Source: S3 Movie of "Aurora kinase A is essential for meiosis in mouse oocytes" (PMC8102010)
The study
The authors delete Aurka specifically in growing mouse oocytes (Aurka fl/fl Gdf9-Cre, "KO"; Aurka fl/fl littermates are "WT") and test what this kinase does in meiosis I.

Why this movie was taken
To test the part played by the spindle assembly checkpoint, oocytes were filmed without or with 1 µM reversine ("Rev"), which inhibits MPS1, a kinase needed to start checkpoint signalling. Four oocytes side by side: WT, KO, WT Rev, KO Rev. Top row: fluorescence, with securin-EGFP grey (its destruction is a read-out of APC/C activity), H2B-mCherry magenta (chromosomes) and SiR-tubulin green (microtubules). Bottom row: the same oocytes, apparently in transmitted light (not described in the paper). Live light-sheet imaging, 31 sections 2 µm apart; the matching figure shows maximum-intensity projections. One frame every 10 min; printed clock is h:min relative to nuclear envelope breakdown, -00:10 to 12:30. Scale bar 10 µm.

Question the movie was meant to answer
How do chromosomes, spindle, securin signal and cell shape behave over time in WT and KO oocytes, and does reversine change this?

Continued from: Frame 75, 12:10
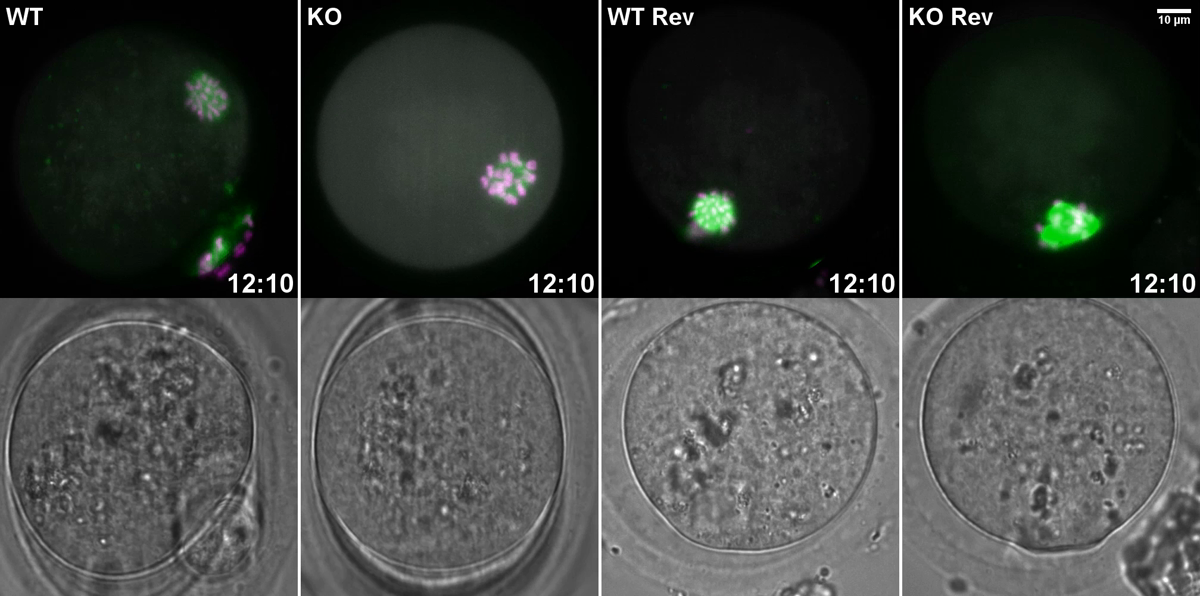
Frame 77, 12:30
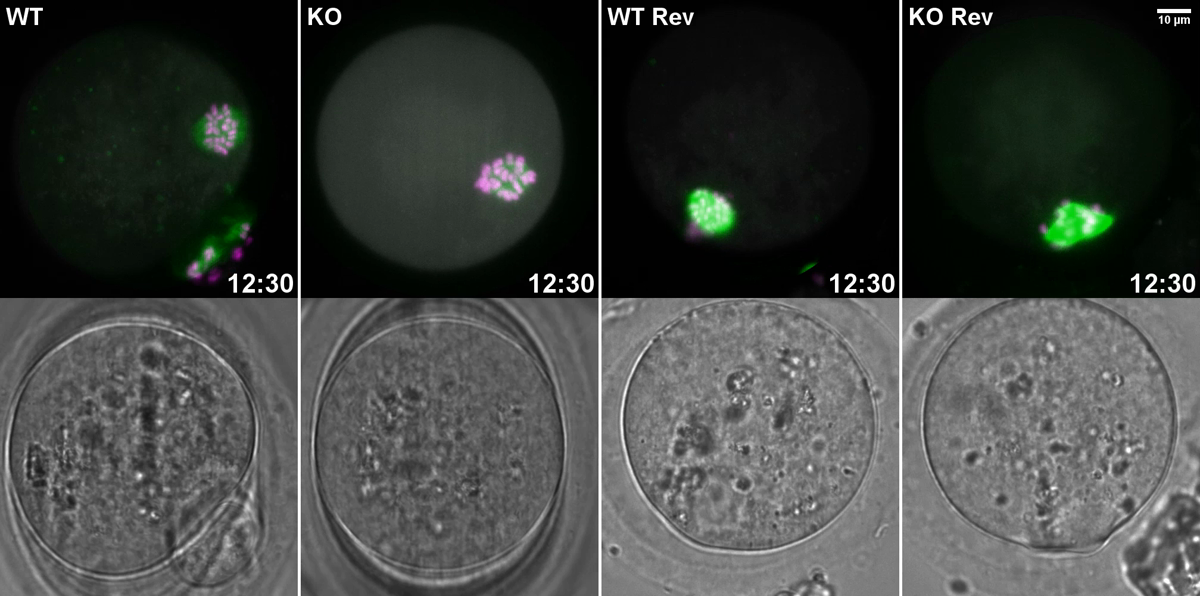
The untreated WT remains in apparent metaphase II arrest. Its chromosome disc narrows as microtubules emerge on both sides by 12:30, which strengthens the view that an intact bipolar spindle is turning near the cortex rather than losing its plate. The polar body still holds dispersed chromosomes.

The KO ends undivided with securin still high, about three quarters of its peak after a slow, steady decline with no sharp fall. Its rosette flattens and widens while only weak tubulin lies between the chromosomes, so neither anaphase nor a robust spindle appears in 12.5 hours.

KO Rev's dense clump stretches slightly along the cortex into a tapered mass, but its chromosomes stay unsegregated and no polar body forms. WT Rev's spindle turns from round to oval, its chromosomes still spread across it, so a tilted plate is likely but its alignment is not certain.

Together, these single cells suggest two separable KO problems: checkpoint-dependent APC/C restraint, which reversine lifts, and defective spindle organization, which it did not correct here.

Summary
Meiosis I needs a bipolar spindle to pull homologs apart and a checkpoint that delays APC/C-driven securin destruction until chromosomes attach. All four oocytes begin with condensed chromatin and high securin. By 01:30 WT and WT Rev have spread their bivalents around a microtubule ball; KO and KO Rev build smaller masses among theirs only from about 02:40. WT bands its bivalents by 05:40, loses securin from about 05:50 (half gone by 07:20), separates homologs at 08:00-08:10, extrudes a polar body by 08:50 and forms a metaphase II-like plate by 10:30. WT Rev loses securin from about 02:10 (half gone by 04:10), before any plate forms, splits its homologs at 06:20 and extrudes a polar body by 06:50. KO keeps most of its securin to 12:30 with crowded, unsegregated chromosomes and never divides. KO Rev loses securin from about 04:00 (half gone by 06:30), bulges at the cell edge at 05:30-05:50, then remains undivided with a narrow, disordered spindle. Loss of AURKA therefore probably impairs spindle building, and the resulting attachment defects sustain checkpoint signalling.

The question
The movie answers partly. In these cells, WT aligns, loses securin, segregates and divides; KO does none of these, apart from a transient cortical bulge. Reversine advances securin loss and division in WT (03:10, 06:50) and permits securin loss in KO (04:40, 06:10, against untreated KO). In this KO Rev oocyte it restores neither clean chromosome separation nor polar body extrusion (12:30). That outcome is not general: in the paper's S4 movie, a second reversine-treated KO oocyte separates its chromosomes and forms a polar body at about 09:20-09:40, and a third starts one that does not last. Checkpoint signalling thus explains the KO's retained securin and part of its failure to divide, but not its spindle defect. One oocyte per condition cannot show how often this occurs, unequal tubulin signal limits spindle comparisons, segregation accuracy was not measured, and reversine may hit other kinases.

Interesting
1. KO Rev ends with much denser microtubules than KO (10:30, 12:30), and most of the rise comes after 08:30, when its securin is nearly at its floor. Falling CDK1 activity after APC/C release may stabilize microtubules despite missing AURKA. Low to moderate confidence, since SiR-tubulin loading could differ. Test: block the APC/C or express stable cyclin B1 in KO Rev, and measure fixed tubulin.

2. Securin falls about two hours later in KO Rev than in WT Rev (half gone at 06:30 against 04:10; compare 03:10 and 04:40). The two other reversine-treated KO oocytes in S4 are also slower than this WT Rev. AURKA might promote APC/C activation independently of MPS1, perhaps through CDK1; incomplete MPS1 inhibition or cell variation could do the same. Low confidence. Test: time securin and cyclin B1 loss in many oocytes with reversine plus nocodazole, which removes spindle differences, and with AURKA rescue.

3. The KO cortex bulges beside its chromosomes while securin is high (06:50), then largely subsides by 08:50. In normal mouse oocytes, protrusion in meiosis I begins only after anaphase onset, triggered by CDK1 inactivation (PMC6168559), so a bulge without anaphase is unexpected. Chromatin lying close to the cortex may remodel actin by itself. The bulge is clear; the Ran-GTP mechanism is a guess. Test: image F-actin and CDK1 activity, with dominant-negative Ran or Arp2/3 inhibition.

